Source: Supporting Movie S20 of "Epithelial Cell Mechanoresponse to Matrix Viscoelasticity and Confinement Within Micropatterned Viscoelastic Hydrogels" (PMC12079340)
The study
The authors make polyacrylamide hydrogels whose stiffness (about 0.3 or 3 kPa) and stress relaxation (elastic or viscoelastic) can be set separately, coat them with fibronectin either uniformly or as narrow lines, and examine how single MCF-10A human breast epithelial cells spread, adhere and migrate on them.

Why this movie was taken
It is one of a set following focal adhesions live in cells confined to lines, one movie per gel type. Here a single cell sits on the stiff viscoelastic gel (about 3 kPa) printed with fibronectin lines about 5 µm wide; the gel type comes from the movie legend and is not labelled in the frames. The cell expresses talin-GFP (CellLight BacMam 2.0), which marks focal adhesions. Single panel, shown as dark signal on a light background; the fibronectin line itself is not labelled. 100× objective, one image every 50 s for 30 min; clock in mm:ss. Scale bar 10 µm.

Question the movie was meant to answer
Where is the talin signal in the confined cell, does it change over 30 min, and does the cell change shape or position?

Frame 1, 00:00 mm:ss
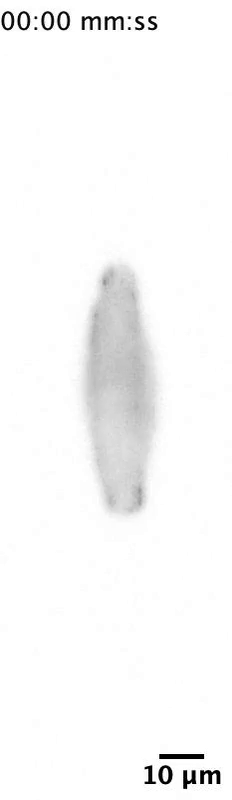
This single MCF-10A breast epithelial cell holds its fibronectin line through integrins, and talin is the link that ties those receptors to actin. In other cells, pulling by actomyosin unfolds talin, exposing sites that recruit vinculin and reinforce the adhesion, so adhesion growth depends on how well the substrate resists. A viscoelastic gel resists at first but relaxes under sustained load, while the narrow line restricts where integrins can bind. The movie asks where talin gathers under those two constraints, whether it turns over within 30 min, and whether the cell moves or reshapes.

At the start the cell is already spread and polarised along one axis, about 57 µm long and 16 µm across its middle, tapering to two blunt ends. The body is wider than the roughly 5 µm line, so its flanks probably overhang gel without ligand. Most talin-GFP is diffuse, consistent with a large unengaged cytoplasmic pool, and the denser middle probably reflects cell thickness. Talin is concentrated in small patches at the corners of both ends, the clearest being a streak a few micrometres long aligned with the cell axis. This suggests adhesions anchoring a cell tensed end to end. Neither end looks like a broad lamellipodium, and one frame cannot show a direction of travel.

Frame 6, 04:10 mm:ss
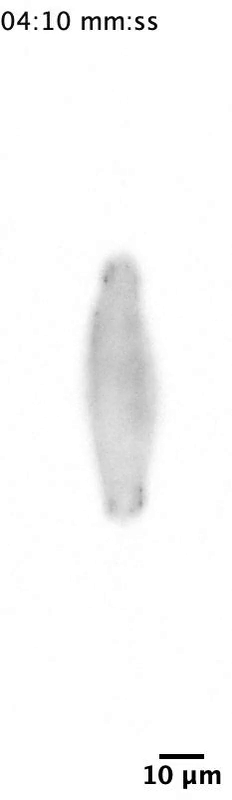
The cell is lengthening along its line, by about 3 µm, while its main anchors hold. The end with the compact talin patch advances about 2 µm, and the streaked end creeps out by roughly 1 µm, so this is mostly stretching with only a small bias toward the first end. The compact patch stays within about 0.5 µm of its place as the membrane moves past it, as expected of an adhesion fixed to the matrix rather than carried with the edge. Actin polymerisation probably drives the extension, although actin is not labelled.

Smaller adhesions are less durable. A faint talin spot on the flank behind the advancing end, opposite the compact patch, fades over the first few minutes, consistent with disassembly, while a spot on the other flank persists. At the streaked end, the streak keeps its position but looks more beaded, perhaps from partial talin loss, whereas the fainter patch at the opposite corner shifts outward with the margin by about 1–1.5 µm. That patch is probably being rebuilt at its outer side as new membrane covers fresh fibronectin, so the extension here gains some anchorage. No comparably strong new adhesion has formed at the other, faster-advancing tip.

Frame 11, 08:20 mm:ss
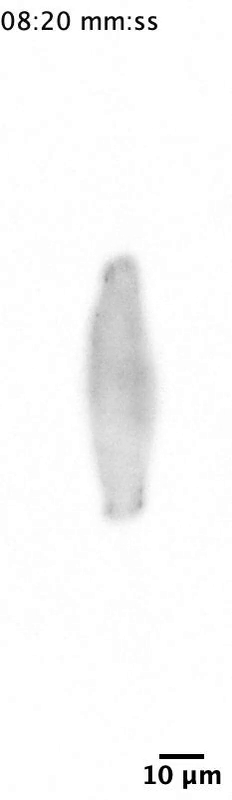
The cell has stopped lengthening and is holding its place on the line, with talin still concentrated at the corners of both ends. The margin of the streaked end neither advances nor draws back measurably, and the opposite tip stays within about 0.5 µm, so the earlier extension has been kept: protrusion and cortical tension are now probably in balance.

The adhesions are less static than the outline. The streak remains beaded in the same place, but its inner bead loses more contrast than its outer one, which suggests that the adhesion is dissolving from its inner side; uniform bleaching would dim both alike. At the opposite corner, the talin patch completes its outward shift and now lies close to the margin, about 2 µm beyond where it began. The faint flank spot persists without moving, so the field itself has not drifted. At the other end, the compact patch looks less punctate and more drawn out along the tapering edge, and a faint talin haze appears across the tip, perhaps because talin is redistributing locally. Where adhesions keep their positions, talin could still be binding and unbinding within them.

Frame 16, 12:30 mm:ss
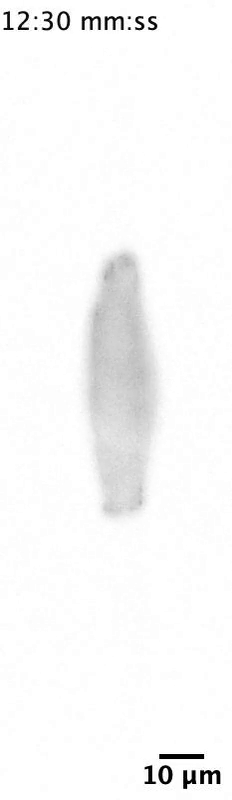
The cell keeps its length and its anchorage, but talin is being rearranged slightly within its two ends. At the end with the compact patch, that patch stays in place as an oblique cluster. A second, diffuse talin-rich zone becomes more distinct just behind the tip late in the interval, on the opposite side from the patch. It may be new adhesion forming under the earlier extension, although it lacks the sharp outline of a mature adhesion and could partly be thicker cytoplasm or a focus change.

At the other end, the margin now draws in by up to about 1 µm until it lies almost flush with the talin, which forms a thin row along the blunt edge. Cortical tension probably pulls the edge in, with the adhesions limiting how far it can retreat. The streak's inner beads weaken further while its outermost bead stays in place. The opposite tip advances by no more than about 1 µm and the body shifts a similar distance the same way, while the faint flank spot stays fixed. This is therefore a small real movement over the matrix rather than drift, though not yet clear migration.

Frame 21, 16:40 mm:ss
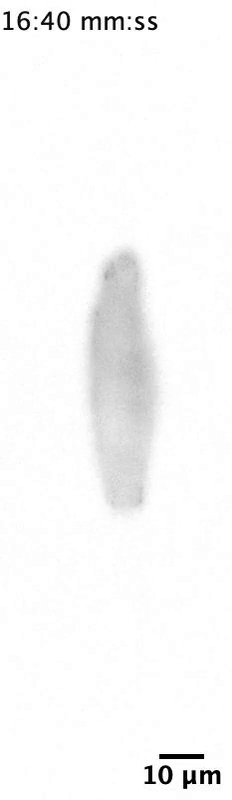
The cell is loosening its grip at one corner of the end with the streak, and the edge there is giving way. The talin patch opposite the streak is still distinct until about 14:10, then fades to a faint, thin mark. Over the interval that corner draws inward by about 1 µm, and the whole end margin withdraws by about 1.5 µm. Adhesion disassembly probably lets cortical tension pull the edge in, though the two changes are too close in time to order. The streak fades but still marks its own corner, so bleaching or focus drift alone would not easily explain such an uneven loss.

The compact patch at the other end holds its place to within a fraction of a micrometre while the tip beyond it creeps forward by about 0.5 µm. The diffuse zone near that tip has not sharpened into a clear adhesion, weakening the idea that new anchorage was maturing there. The body follows by about 1 µm, bringing its total shift to nearly 2 µm past a flank spot that has stayed put. Rear withdrawal now outpaces front advance, so the cell has a weak but real front–rear bias.

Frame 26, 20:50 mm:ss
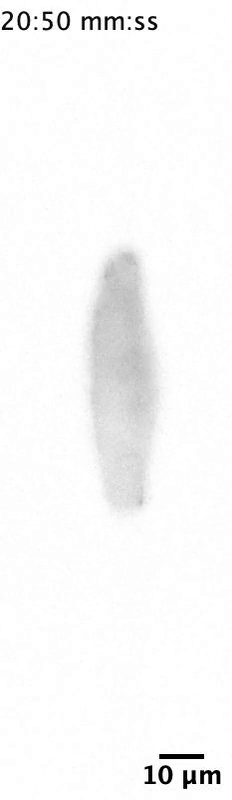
The cell pauses on its line while most of its talin-rich adhesions weaken and one recovers. Both tips stay within about 1 µm of their earlier positions and the body keeps its width, so the weak front–rear bias suggested earlier has not developed into faster migration.

The compact patch, the most durable anchor at its end, stays where it is but has lost contrast, and the faint flank spot behind it becomes hard to distinguish by the end. The diffuse zone across the tip persists and is now about as distinct as the fading patch, so some adhesion there remains possible. At the opposite end, the last mark of the lost corner patch disappears and that corner rounds off. The streak reduces to one small spot at the extreme outer corner, with talin behind it fading. That spot does more than survive: its contrast rises by roughly a quarter from 16:40 while its neighbours dim, which bleaching or a general focus drift would not produce. The inner part of the adhesion is probably disassembling while the outermost part gains talin, perhaps because it now carries more of the load. That the cell does not shorten suggests that the remaining adhesions still balance its tension.

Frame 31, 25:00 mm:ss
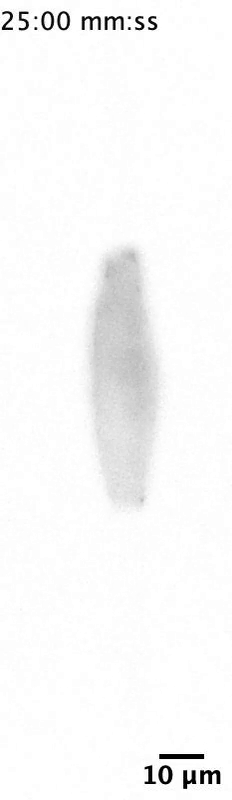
The cell keeps its length and position but appears to be consolidating its hold at the end with the compact patch. Talin spread across that tip gathers into a denser patch at the corner opposite the older one, clearest from about 22:30 to 24:10 and slightly softer by 25:00. The gain is local while the cell as a whole does not brighten, which revives the idea, doubted earlier, that new adhesion is forming under the extension. Its blurred outline still leaves local thickening or a focus change possible. The older patch stays in place and remains visible, so this end is now probably held at two corners.

At the opposite end, the small talin spot persists at its corner, whereas the corner that lost its talin patch edges inward by roughly 1 µm, narrowing the end. That fits cortical tension pulling in an edge with little anchorage. Neither tip moves clearly, so the cell is remodelling its adhesions without migrating.

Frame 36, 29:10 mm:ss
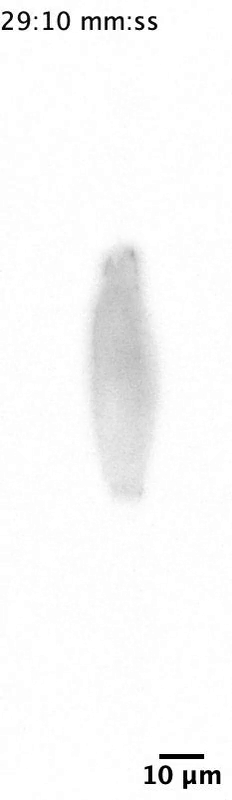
The cell is now pulling in its weaker end while its hold at the other end strengthens. The end that once carried the streak withdraws by about 1.5–2 µm, mostly after 26:40. Its last distinct talin spot starts to soften by 25:50, is faint by 27:30, and moves inward with the margin by about 1.5 µm in small steps. This looks like an adhesion slipping as it dissolves under contractile load; in other cells, raised local contractility makes adhesions slide inward and then disassemble (PMC11217342). Loss and replacement further in remains possible, because the spot is faint and sampled only every 50 s.

At the opposite end, the newer corner patch sharpens into a short streak along the cell axis by 28:20–29:10, strengthening the case for a real adhesion there. The older patch resolves into small oblique streaks, though better focus may contribute. This tip creeps forward by less than 1 µm, so the cell shortens slightly.

This is the clearest front–rear asymmetry yet, and the body goes with it, moving about 1 µm toward the strengthening end in this interval and roughly 3.5–4 µm since the start. Talin has stayed mainly at the ends and been remodelled there while the whole cell has crept slowly along its line.

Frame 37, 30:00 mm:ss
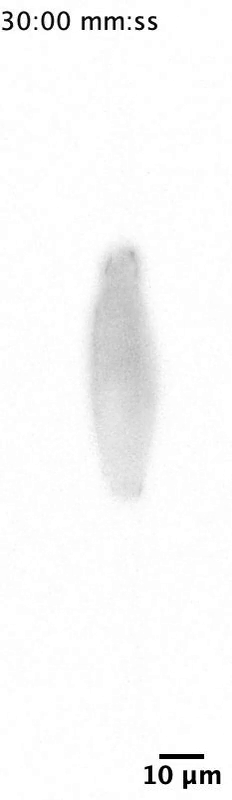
The cell holds its length and position over these last 50 s, so the retraction of its weaker end has at least paused. At the opposite end, talin still marks both corners, in the newer axial streak and the older oblique patch, so the two-cornered hold reported earlier survives. The older patch's fine streaks now look like one, a difference small enough to be focus. At the withdrawn end, talin along the margin is fainter, leaving a small mark at one corner, so some anchorage probably remains there.

The body still shows only diffuse talin, with no resolvable adhesions along its flanks. Across 30 min, the cell has ended close to its starting length, about 57 µm, but both ends and the body have moved roughly 4 µm the same way along the line. That equals a net speed of about 8 µm per hour, slow creep that is too brief here to call sustained migration. Adhesions were remodelled at the tips, probably while front advance and rear withdrawal stayed nearly matched. This movie alone cannot attribute that to gel relaxation or confinement.

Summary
This breast epithelial cell grips fibronectin through integrins, which talin links to actin. Contraction probably loads these adhesions, so their gain or loss decides which end holds. At 00:00 the spread cell is about 57 µm long, with talin patches at the corners of both ends. By 04:10 it has stretched about 3 µm, mostly at the compact-patch end, and it holds that length until about 08:20. The streaked end then withdraws by about 5 µm in all: it loses one corner patch after 14:10, its streak shrinks to one outer spot that regains talin until about 23:20, and that spot softens and slides inward from 25:50. Talin meanwhile gathers at a second corner of the advancing end from about 22:30, sharpening into a streak by 28:20–29:10. Length at 30:00 is nearly unchanged, but both ends and the body have moved about 4 µm the same way, a slow creep of about 8 µm per hour. Diffuse talin-GFP dims unevenly, by about a third near the withdrawing end and by less than a tenth near the advancing one. Uniform bleaching cannot explain that; thinning of the rear or a tilt in focus could.

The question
Talin is mostly diffuse, with distinct adhesions concentrated at the corners of both ends and only faint spots on the flanks early on (00:00, 08:20). It does change: the streaked end loses most of its patches (16:40, 25:00), while the other gains a second corner adhesion (25:00, 30:00). The cell keeps its elongated form, narrows at the weaker end and shifts slowly along its axis. A flank spot that stays fixed until at least 16:40, while the body moves nearly 2 µm past it, shows that the early shift is not stage drift; the later shift has no such marker. Talin turnover is only partly answered, because bleaching and focus remain. One cell on one gel cannot show what viscoelasticity or confinement contributes; the study's single cell on a patterned stiff elastic gel also loses adhesions at one end and withdraws it.

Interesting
First, adhesion loss at one end precedes gain at the other, which could mean that tension or talin supply is coupled across the cell. Confidence is low from one cell. Releasing one end by laser ablation while tracking talin and traction at the other would test it.

Second, the older patch seems nearly fixed within intervals, yet its centre ends about 2–3 µm further forward, and the fainter corner patch at the other end moved outward about 2 µm with the margin by 08:20. These adhesions could be growing at their outer side and dissolving behind, or sliding as the gel yields. The streak, which loses its inner beads while its outer bead holds, favours the first. Confidence is low to moderate. Faster TIRF imaging with beads in the gel and labelled fibronectin would separate these.

Third, adhesions sit at paired corners rather than across the tip, perhaps where tension concentrates or at the line's borders. In fibroblasts on micropatterns, focal adhesion kinase lines the inner border of the adhesive area (PMC7017285), and the cell on the patterned stiff elastic gel shows the same paired corners, so the pattern does not need a viscoelastic gel. Its cause is not certain. Imaging the line, actin and vinculin while varying line width would test it.

